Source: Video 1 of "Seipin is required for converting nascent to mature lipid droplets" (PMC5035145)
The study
The authors use cultured Drosophila and human cells to ask what seipin, a membrane protein of the endoplasmic reticulum (ER), does in the formation of lipid droplets, the organelles that store neutral lipids such as triglycerides.

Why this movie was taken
To follow the early period of droplet formation live. Two Drosophila S2 cells are shown side by side: left, labelled WT, a control cell; right, labelled KD, a cell in which seipin was knocked down by RNAi. Oleic acid was added immediately before imaging to induce droplet formation. Red is cherry-LiveDrop, a membrane hairpin from the enzyme GPAT4 fused to mCherry, which can sit in the ER membrane and on the surface of lipid droplets. Green is BODIPY 493/503, a dye for neutral lipid; overlap looks yellow or orange. Spinning disk confocal, single optical plane, deconvolved, one frame every 30 s for 30 min; the clock is min:sec. No scale bar is seen in the frames.

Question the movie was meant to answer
How do the LiveDrop and BODIPY signals change over time after oleic acid, and do the two cells differ?

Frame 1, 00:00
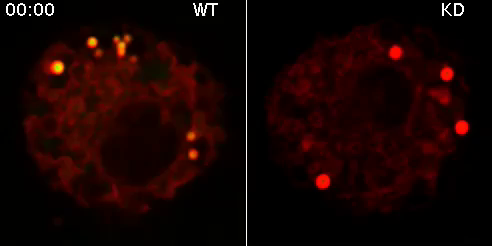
These two Drosophila S2 cells are about to turn a fatty acid load into stored fat. Normally, ER enzymes activate incoming oleic acid and esterify it into triglyceride, which collects between the leaflets of the ER membrane. When enough gathers, it separates as an oil lens that buds toward the cytosol under a phospholipid monolayer. The LiveDrop hairpin can sit in both the ER bilayer and this monolayer and is known to load droplets while they form (PMC9481466), so its concentration into puncta can report new droplet surface, while BODIPY reports the oil. Knocking down seipin tests what this ER protein contributes to these steps.

At time zero, LiveDrop lies mostly in the ER of the control cell, as a network around the unlabelled nucleus. A few peripheral puncta and two beside the nucleus carry both markers, so they are probably droplets made before the oleate arrived. The knockdown cell has somewhat fainter ER signal and four large, round, intensely LiveDrop-positive bodies. BODIPY is almost absent from this whole cell, with a diffuse signal about a tenth of the control's, so the dye has probably not entered yet and the bodies' oil content cannot be judged. They may be older droplets coated with LiveDrop, or protein aggregates. Their LiveDrop pattern already differs from the control's before oleate could have acted.

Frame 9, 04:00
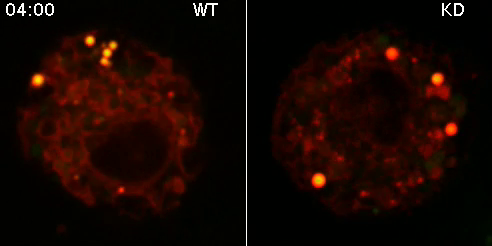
Both cells have begun concentrating LiveDrop into new small puncta, probably the first droplet surfaces forming as oleate is esterified in the ER. The puncta become clear from about 2 to 2.5 minutes. In the control cell they are few and scattered through an ER network that otherwise stays evenly labelled. By 4 minutes the knockdown cell has many more, some in rows and clusters, so losing seipin does not prevent this early step and may let it start at too many sites. Most puncta show little BODIPY. Their oil may still be too scant to detect, although LiveDrop clustering in the ER membrane without a lens would look similar.

The dye itself is still arriving, so these minutes cannot time the oil. The diffuse BODIPY signal of the knockdown cell climbs from almost nothing to near its plateau by about 2.5 minutes, and the control's rises too. The large knockdown bodies gain BODIPY over the same minutes, most clearly in their centres, while their mCherry does not fade. This favours older, oil-filled droplets taking up dye over protein aggregates, and is no sign of growth.

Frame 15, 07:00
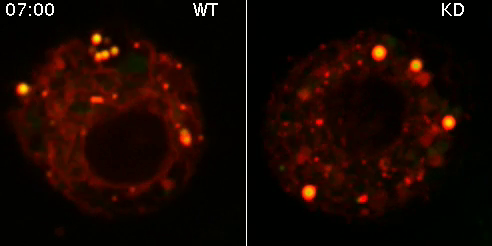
The control cell is turning some early sites into stronger, separate droplet-like puncta, probably as new triglyceride enlarges the surface that LiveDrop can occupy. By 7 minutes these puncta stand out along ER strands and near the nuclear envelope, and about half of the new ones carry faint BODIPY. A brighter BODIPY-positive pair beside the nucleus has come back into view where two droplets lay at time zero, so it is probably those older droplets moving through the optical plane rather than a new site.

The knockdown cell is still adding sites: its distinct LiveDrop puncta rise from about 40 at 4 minutes to about 50, mostly dim and with little BODIPY. This fits sites that start but fill poorly. In other work, seipin sits at ER–droplet contacts and seems to be needed for continuous droplet growth through them (PMC9935593); without it, oil may be spread among too many sites. A single plane cannot yet establish that these particular puncta are stalled.

All four large knockdown bodies now have a BODIPY-rich core inside a LiveDrop rim, strengthening their identification as older droplets. Two were still LiveDrop-dominated at 4 minutes, so staining was not complete by 2.5 minutes. Their diameters change little, leaving net growth unproven.

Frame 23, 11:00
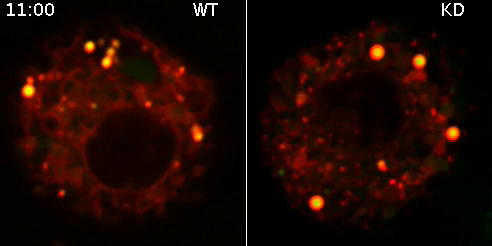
The knockdown cell keeps starting LiveDrop sites, while the control's number changes little: distinct puncta in the knockdown rise from about 50 at 7 minutes to about 60, and LiveDrop marks far more puncta than BODIPY does. In the control cell, the older BODIPY-positive pair beside the nucleus turns and shifts but stays as two touching bodies, so real droplets can cluster without fusing. A few small puncta near the nuclear envelope and in the outer ER show BODIPY by 11 minutes, but they come and go in this plane, so they cannot be tracked as growing. LiveDrop remains abundant in the ER network.

Most knockdown puncta are small, dim and mobile, densest in patches of the peripheral cytoplasm, and show little BODIPY, which strengthens the idea of many poorly filling sites. A few behave differently. One punctum below the nucleus, followed since about 8:30, gains LiveDrop and BODIPY, and a LiveDrop-rich body beside the nucleus, not visible there at 5 minutes, becomes large by 10 minutes with faint BODIPY; growth or entry into the plane could explain each. The four older droplets keep their oil cores and roughly their size, so they show no clear net growth or fusion.

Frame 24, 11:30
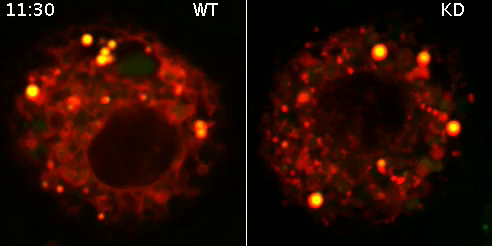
Neither cell makes a clear step in droplet growth over these 30 seconds. LiveDrop and BODIPY brighten together by about 40 percent in both cells, ER, background cytoplasm and droplets alike and without a matching gain in sharpness, which points to exposure or image scaling; synthesis or new LiveDrop targeting would not act this evenly and fast. The broader BODIPY cores in the knockdown droplets therefore do not show a burst of filling.

The control cell's peripheral droplets stay as distinct touching bodies, as does the pair beside the nucleus, so contact still does not lead to fusion. They lie beside a compartment with weak, diffuse BODIPY and no LiveDrop rim, probably a vacuole or endolysosome rather than a giant droplet.

In the knockdown cell, several small LiveDrop puncta line up like beads running inward from a large older droplet. A shorter row was already there at about 9 minutes, and the brighter frame shows it better. The puncta may sit along one ER tubule, which would fit closely spaced initiation sites, though the tubule itself is not resolved. They show little BODIPY, so whether they contain oil remains open.

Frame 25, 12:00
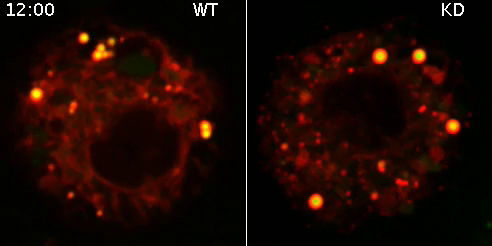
Both cells mainly rearrange existing droplets and sites over these 30 seconds, with no clear step in filling. The ER and small puncta of both cells dim back together, which supports reading the 11:30 brightening as an exposure change.

In the control cell, the touching pair beside the nucleus and the peripheral cluster again shift without merging. A smaller LiveDrop doublet in the inner cytoplasm is now resolved, with some BODIPY in at least one member. It may be two young droplets beginning to hold detectable oil, though its earlier blurred appearance means focus could explain the change. Another punctum near the nuclear envelope leaves the plane, so these sites remain hard to follow.

In the knockdown cell, the beaded row shortens: its outer members regroup as an elongated doublet nearer the nucleus, while two or three puncta stay lined up beside the older droplet. Part of the row is therefore a lasting arrangement, which suits sites held along one membrane strand, though docking on the droplet would look the same. A LiveDrop-rich, BODIPY-poor patch that has lain against another older droplet since the start now stands clear of it, so it was a neighbouring structure rather than part of that droplet. The older droplets keep their rims, oil cores and size.

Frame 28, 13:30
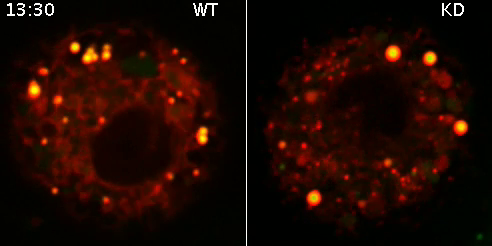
The control cell now shows more of its scattered ER sites with detectable oil, as expected if new triglyceride is reaching them. By 13:30, separate small puncta in the inner ER, near the nuclear envelope and at the periphery carry BODIPY with LiveDrop; distinct BODIPY-positive puncta rise from about 25 to 35. Passage through the plane could account for some, so this is a trend rather than measured growth of any one site. The peripheral cluster regroups and the pair beside the nucleus turns, still without clear fusion.

The knockdown cell adds sites as well, from about 60 distinct LiveDrop puncta at 11 minutes to more than 70, but most remain poor in BODIPY. Below its nucleus, a touching pair comes apart by 13:00: one member, the punctum that gained oil earlier, keeps BODIPY, the other shows almost none. These were therefore separate bodies, and a few sites hold oil while most remain poor in it. The older droplets keep their size.

The LiveDrop patch near an older droplet persists as a smooth, rounded, BODIPY-poor body. This makes a simple cluster of sites less likely; it may be an ER whorl, or a lysosome retaining degradation-resistant mCherry.

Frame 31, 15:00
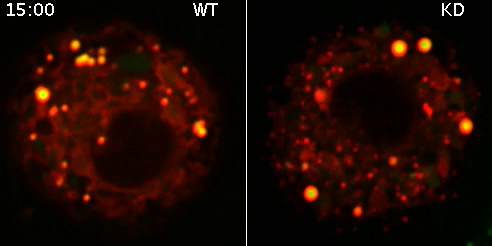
The control cell continues its slow trend, holding modest oil in separate, well-spaced sites. Small LiveDrop puncta with BODIPY lie throughout its ER and against the nuclear envelope, but their number does not clearly rise over these 90 seconds. One left peripheral droplet changes from elongated to round; two touching droplets turning in the plane could explain this as well as fusion. The peripheral cluster still keeps distinct members.

The knockdown cell is still gaining LiveDrop puncta, now about 85 distinct ones, and about two-thirds lack clear BODIPY. LiveDrop gathers beside the nucleus without detectable oil: separate puncta there at 14:00 give way to a bright body with a tail at 14:30, then an intense elongated doublet at 15:00. These are probably poorly filled sites clustering, though an ER membrane fold could look similar. Its nuclear outline also sharpens, so a shift in plane may contribute. A punctum with some BODIPY brightens at the lower edge by 14:00 and persists. A dimmer punctum was nearby in the preceding minute, so it is more likely moving into view than filling that fast. Two older droplets draw closer without touching, so their rims and cores remain separate.

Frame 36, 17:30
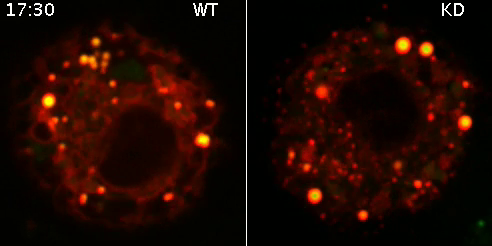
The control cell's droplets remain separate units that touch without clearly merging. The right peripheral doublet looks round at 16:30, lobed at 17:00 and nearly round again by 17:30. Rotation or a shift through the plane explains this better than fusion, and makes rotation a stronger reading for the left droplet's earlier rounding. The peripheral cluster loosens into several BODIPY-positive members. Small sites in the ER now mostly carry LiveDrop with modest BODIPY, but the one against the nuclear envelope leaves view as others appear near the lower periphery, so filling cannot be followed site by site.

In the knockdown cell, the doublet beside the nucleus breaks into separate puncta by 15:30 and regroups briefly, so my suggested clustering was transient, and a stable membrane fold is less likely. Small BODIPY-poor puncta still dominate. A rounded body on the nucleus's other side fades, then sharpens by 17:00 with some BODIPY, probably a droplet re-entering the plane. The older droplets keep their size.

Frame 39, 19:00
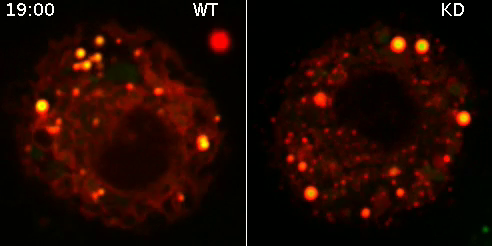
The control cell keeps its oil in separate units that touch without merging. The right peripheral body, nearly round at 17:30, shows a side lobe at 18:00, lengthens, and is plainly two-lobed by 19:00. Its rounding was therefore not completed fusion, which strengthens rotation or a focus shift as the explanation. The peripheral cluster rearranges with its BODIPY-positive members still distinct. Small ER sites come and go as the nuclear outline blurs, so a shifting plane hides any filling.

The knockdown cell still holds many small, BODIPY-poor LiveDrop puncta below its nucleus, with only a few nearby carrying oil. Nearly twenty minutes of persistence fits poor filling, though not of the same individual sites. Two older droplets approach at 18:00 and separate again, with sizes unchanged.

A large mCherry-bright, BODIPY-poor body appears abruptly outside the control cell at 19:00. It is probably drifting debris or a cell fragment, not a new droplet.

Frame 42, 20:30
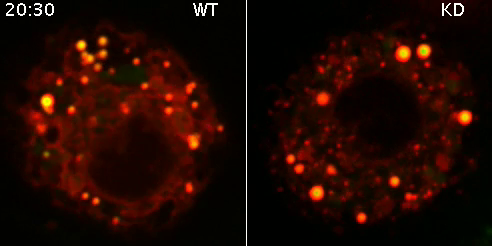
The control cell is showing more well-separated sites, as expected if oleate-derived triglyceride is filling droplets across its ER. Between the nucleus and the right edge, a few LiveDrop puncta at 19:00 become about ten by 20:30. They accumulate over successive frames, are similar in size, and many carry modest BODIPY. This supports the slow filling trend, although the nuclear outline also changes, so some puncta probably moved into the plane rather than formed there. Two elongated bodies in this region shift between single and two-lobed shapes, and the peripheral cluster keeps distinct members, so clear fusion is still absent.

The knockdown cell has reached about 95 to 100 distinct LiveDrop puncta, and roughly two-thirds lack clear BODIPY. A minority is enlarging. The droplet below the nucleus, visible since about 9 minutes, widens and about doubles its BODIPY between 19:00 and 20:30; centring in the plane may add to so quick a rise, but it now clearly exceeds its neighbours. Oil is therefore distributed unequally, with a few droplets gaining while most sites stay poor. The older droplets keep their size and remain separate.

The bright body outside the control cell is gone by 19:30, confirming that it was passing material.

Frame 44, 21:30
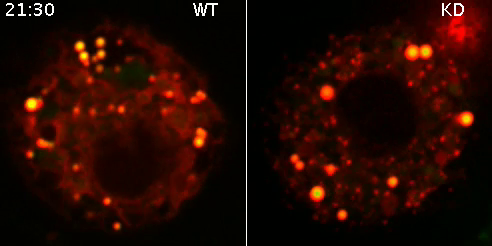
In the knockdown cell, two older droplets come into contact but remain separate. Their gap narrows by 21:00, and by 21:30 they touch with distinct BODIPY cores and unchanged sizes. Coalescence would normally round such a pair quickly, so this looks like contact only, with both monolayers probably intact, though later fusion remains possible. The older droplet at the far edge keeps a LiveDrop-rich, BODIPY-poor point facing the cell interior, which may be attached ER membrane or a small neighbouring punctum. Around them, small BODIPY-poor puncta still dominate.

The control cell redistributes its sites. Fewer separate puncta remain near its right edge, while a row becomes clear above the nucleus and others appear beside the left vacuole. This weakens my 20:30 reading of accumulating sites as filling, since movement through the plane could explain much of it. The right doublet is again two-lobed, still unfused.

The diffuse mCherry-bright material beside the knockdown cell drifts in from outside over about a minute, so it is probably debris or a neighbouring cell's edge.

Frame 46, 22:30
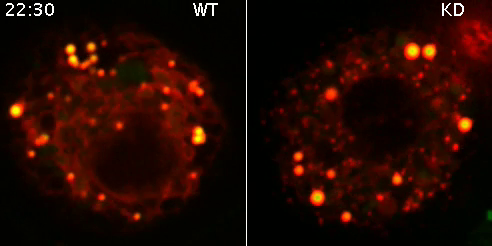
The knockdown cell's two older droplets ease apart without fusing. Their centres are about a fifth farther apart at 22:30 than at 21:30, but their LiveDrop rims still meet and no full gap opens, so they remain neighbours at the edge of contact. Sizes and BODIPY cores are unchanged. A smaller oil-containing pair on the opposite side of the cell also parts. Seipin loss has therefore not made these droplets merge on touching, and the monolayers probably keep the oil cores apart. The large droplet beside the nucleus, not one of the four present at the start, loses much of its BODIPY core and brightness, more likely because it is leaving the plane than losing oil so quickly. Small BODIPY-poor puncta still dominate.

In the control cell, the row above the nucleus breaks up, which again points to moving sites and a shifting plane. The body beside the left vacuole looks compact at 22:00, then elongated with a BODIPY-richer end at 22:30, so its members had not fused. The peripheral cluster settles into a curved chain, its larger droplets linked by smaller, LiveDrop-richer puncta. Stronger BODIPY in the right cluster accompanies its turning, so it does not establish filling.

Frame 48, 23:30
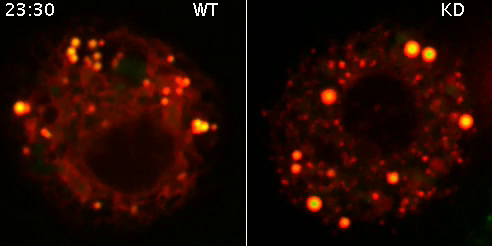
The control cell's droplets keep regrouping without merging. Its peripheral chain opens into two short groups within a minute, so the links I described at 22:30 were transient neighbours rather than a settled arrangement. A compact LiveDrop-rich body in the outer ER, beyond the nucleus's upper right, resolves into several separate puncta by 23:30, so it was a cluster of small sites. The right doublet turns and now has a small LiveDrop-rich neighbour. The nucleus looks larger and sharper as puncta along its lower side vanish, so the plane has shifted and counts cannot measure filling.

In the knockdown cell, the large droplet beside the nucleus regains its brightness and BODIPY core, confirming that its earlier dimming was loss of focus rather than loss of oil. The older pair stays rim to rim, with separate cores and no fusion. At the far edge, the LiveDrop-rich point loosens from its droplet, favouring a neighbouring punctum over attached ER. The droplet below the nucleus keeps its gain in BODIPY, so that enlargement was not a passing flicker. Small, BODIPY-poor puncta still dominate.

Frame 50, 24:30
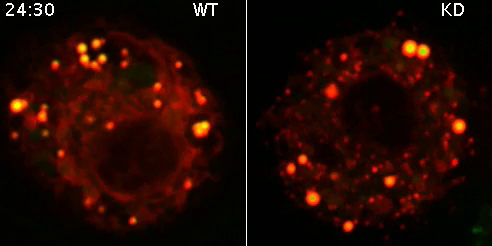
The control cell's small sites are dispersing through an ER that keeps abundant LiveDrop. The outer ER cluster breaks up by 24:00: two members, still close together, shift to the cell edge while others stay inward, so these sites are mobile and not joined. The peripheral droplets rearrange into an open ring of oil-rich bodies with smaller LiveDrop-richer ones between them. The right group turns into a compact, still lobed body. Layered ER around the nucleus also becomes clearer, so the plane has probably shifted again and newly visible puncta cannot be counted as new.

In the knockdown cell, the two large older droplets press together again with separate cores, and a smaller pair touches at 24:00 and parts by 24:30. Repeated contact without merging strengthens the view that their monolayers resist coalescence. The large droplet beside the nucleus again loses its visible core, as it did when it last left focus. Small BODIPY-poor puncta still dominate, without a clearly resolved tubular ER between them. The faint LiveDrop signal between puncta is nevertheless about as strong as at the start, so the many puncta have not visibly emptied the ER of LiveDrop.

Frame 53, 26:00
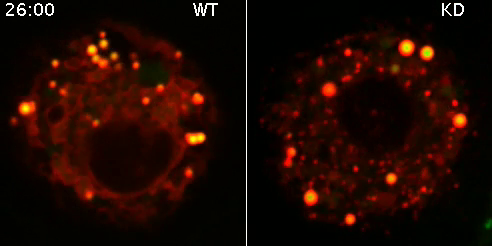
The control cell is holding oil in discrete, mobile droplets, with no visible burst of filling. Two small sites next to the weakly BODIPY-positive vacuole can be followed for these 90 seconds. They drift apart slightly but keep similar size and modest BODIPY, so any triglyceride gain here is too slow to see. This tempers my repeated statement that small sites cannot be followed. The right peripheral group unfolds from a compact lobed body into a plain doublet by 26:00, so its members had not fused. The peripheral ring tightens, its droplets still distinct.

In the knockdown cell, the two large older droplets stay close at 25:00 and are clearly apart by 25:30, their cores and sizes unchanged. This is the first full gap since they met at 21:00 to 21:30, so about four minutes at the edge of contact ended without fusion. The large droplet beside the nucleus rounds up and brightens again, again favouring focus over oil loss. A BODIPY-positive body with little LiveDrop becomes clearer above the nucleus, perhaps a dye-retaining endolysosome. Small, BODIPY-poor puncta still dominate.

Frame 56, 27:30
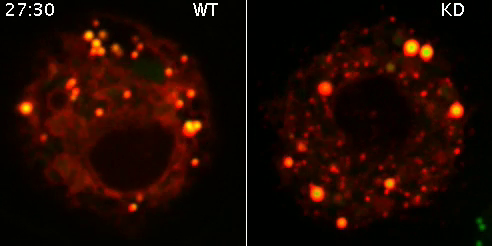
The control cell keeps its oil in small, mobile droplets that gather and part without fusing. Two sites near the left vacuole come together as a compact body by 26:30, then open into at least two parts by 27:30, so they had only clustered. The two sites I followed beside the weakly BODIPY-positive vacuole move much farther apart, with little change in size or BODIPY. Over three minutes their filling is still too slow to see, and their separation shows that they move independently, perhaps carried by ER or cytoskeletal motion. The right peripheral doublet turns and shows a third, LiveDrop-richer member by 27:30.

In the knockdown cell, the two large older droplets approach at 27:00 and touch by 27:30, a third contact, with distinct cores and unchanged sizes. A smaller touching pair at the opposite edge separates by 26:30 and stays apart. Small, BODIPY-poor puncta still dominate, so oil remains concentrated in a few droplets even this late.

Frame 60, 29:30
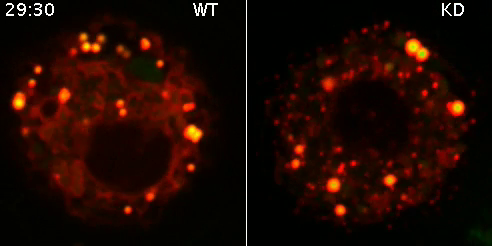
The control cell keeps its stored oil in small, mobile droplets that regroup over these two minutes without clear fusion. Several small LiveDrop puncta near the left vacuole gather again into a compact body by 28:00 and stay together, still slightly lobed. A short, rod-like body at the upper left cell edge separates into two puncta by 29:30, so its members had only been touching. The left peripheral droplet gains a LiveDrop-rich lobe from 28:30, probably a small neighbour docking or turning into view.

In the knockdown cell, the two large older droplets now stay in contact for about two minutes, longer than before, and overlap by 29:30 with separate BODIPY cores. The smaller member looks slightly reduced, but tilt could explain this, so oil transfer is unproven. Small, BODIPY-poor puncta still dominate. Near thirty minutes, the cells therefore still differ: seipin loss leaves many LiveDrop sites with little detectable oil, while the control has fewer sites, most with some oil.

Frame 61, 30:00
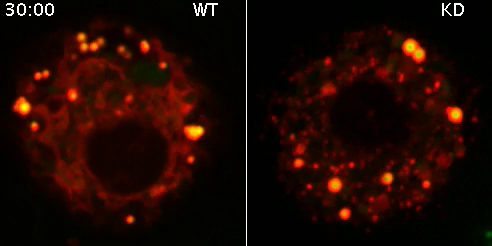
The control cell ends the half hour still holding oil in discrete, mobile droplets. Two small peripheral sites regroup into a side-by-side doublet, while the pair above the nucleus moves apart and dims, probably partly leaving the plane. The left peripheral droplet keeps a distinct LiveDrop-rich lobe beside its BODIPY-rich part, favouring a docked neighbour. The compact body near the left vacuole looks rounder, but tilt could explain this as well as fusion.

In the knockdown cell, the two large older droplets remain in contact with separate cores. The smaller one shrinks no further, so oil transfer gains no support. Many small puncta dim together, probably from focus, and most still lack clear BODIPY.

Across the movie, both cells start LiveDrop sites within minutes. The control levels off at about 45 distinct puncta, its new ones increasingly oil-positive, within a persistent ER network. The knockdown climbs to about 100 by 20 minutes and then levels off, with most staying poor in oil while a few, such as the one below the nucleus, enlarge steadily. This fits seipin helping nascent droplets acquire oil, and recalls the mix of tiny and supersized droplets described after seipin loss (PMC9935593), though one cell each in a single plane cannot show which individual sites stall.

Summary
Oleic acid is normally esterified in the ER into triglyceride, which forms lenses that bud as droplets. LiveDrop marks ER and droplet surface; BODIPY marks neutral lipid. At 00:00 the control cell had a LiveDrop-labelled ER network and some oil-positive droplets. The knockdown cell had fainter ER and four large LiveDrop-rich bodies, but BODIPY had barely entered it; as dye arrived they showed oil cores, so they were probably older droplets. New LiveDrop puncta became clear at 2–2.5 minutes in both cells. Distinct puncta then rose in the knockdown to about 40 by 04:00, 60 by 10:00 and 100 by 20:00, where they levelled off; the control levelled near 45 from about 17:00, older droplets included. New control sites became more oil-positive over time. Most knockdown puncta stayed small and oil-poor, while a few enlarged, notably one below the nucleus followed from 08:30 to 30:00, whose BODIPY rose several-fold. Droplets in both cells touched and parted without clear fusion, including the large knockdown pair, which met at 21:30, was clearly apart at 25:30 and met again from 27:30.

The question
Largely, for these two cells. LiveDrop went from mainly ER, plus existing droplets, to new puncta within minutes in both. BODIPY during the first 2–4 minutes mostly reports dye entering, so it cannot time early oil. Later the cells clearly diverge: among distinct puncta away from the older control droplets, about two-thirds carry BODIPY in the control from 14:00 on, against about a third in the knockdown, and the knockdown has about twice as many puncta in all. This fits seipin helping nascent droplets acquire oil rather than being required to start LiveDrop sites. The paper's matching movie of human cells shows the same contrast: small puncta become BODIPY-positive in the control and mostly do not in the seipin knockout. This movie alone does not prove it: there is one cell per condition, the cells already differed at 00:00, a single plane limits counts and tracking, and BODIPY-poor puncta may not be droplets.

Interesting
1. Before oleate could act, the large knockdown bodies were already strongly coated with LiveDrop. Their later gain of BODIPY followed dye entry into the whole cell, and their mCherry did not fade, so the shift itself says little about oil. The heavy coat may be real: in other Drosophila cells, seipin loss lets late cargoes such as full-length GPAT4 reach droplets early (PMC9481466). Confidence is low, since expression could differ. Test by preloading BODIPY, omitting oleate, matching expression and re-expressing seipin.

2. A minority of knockdown droplets enlarged while most sites stayed poor. Oil may flow to a few droplets with working ER connections, or pass from small to large ones. I am confident of sustained enlargement for the droplet below the nucleus, less so for others that may have moved into the plane. The signal between puncta did not fall, so LiveDrop has not visibly drained from the ER. Test with volumetric tracking, an independent ER marker, FRAP and labelled fatty acid.

3. Large knockdown droplets made repeated contact without visible coalescence, and remained in contact from 27:30 to 30:00. Their monolayers may resist fusion over this period; I am fairly confident for this pair only. Test with fast volumetric imaging of many pairs over hours, varying phosphatidylcholine supply, and bleaching one member's fluorescent lipid to detect transfer.

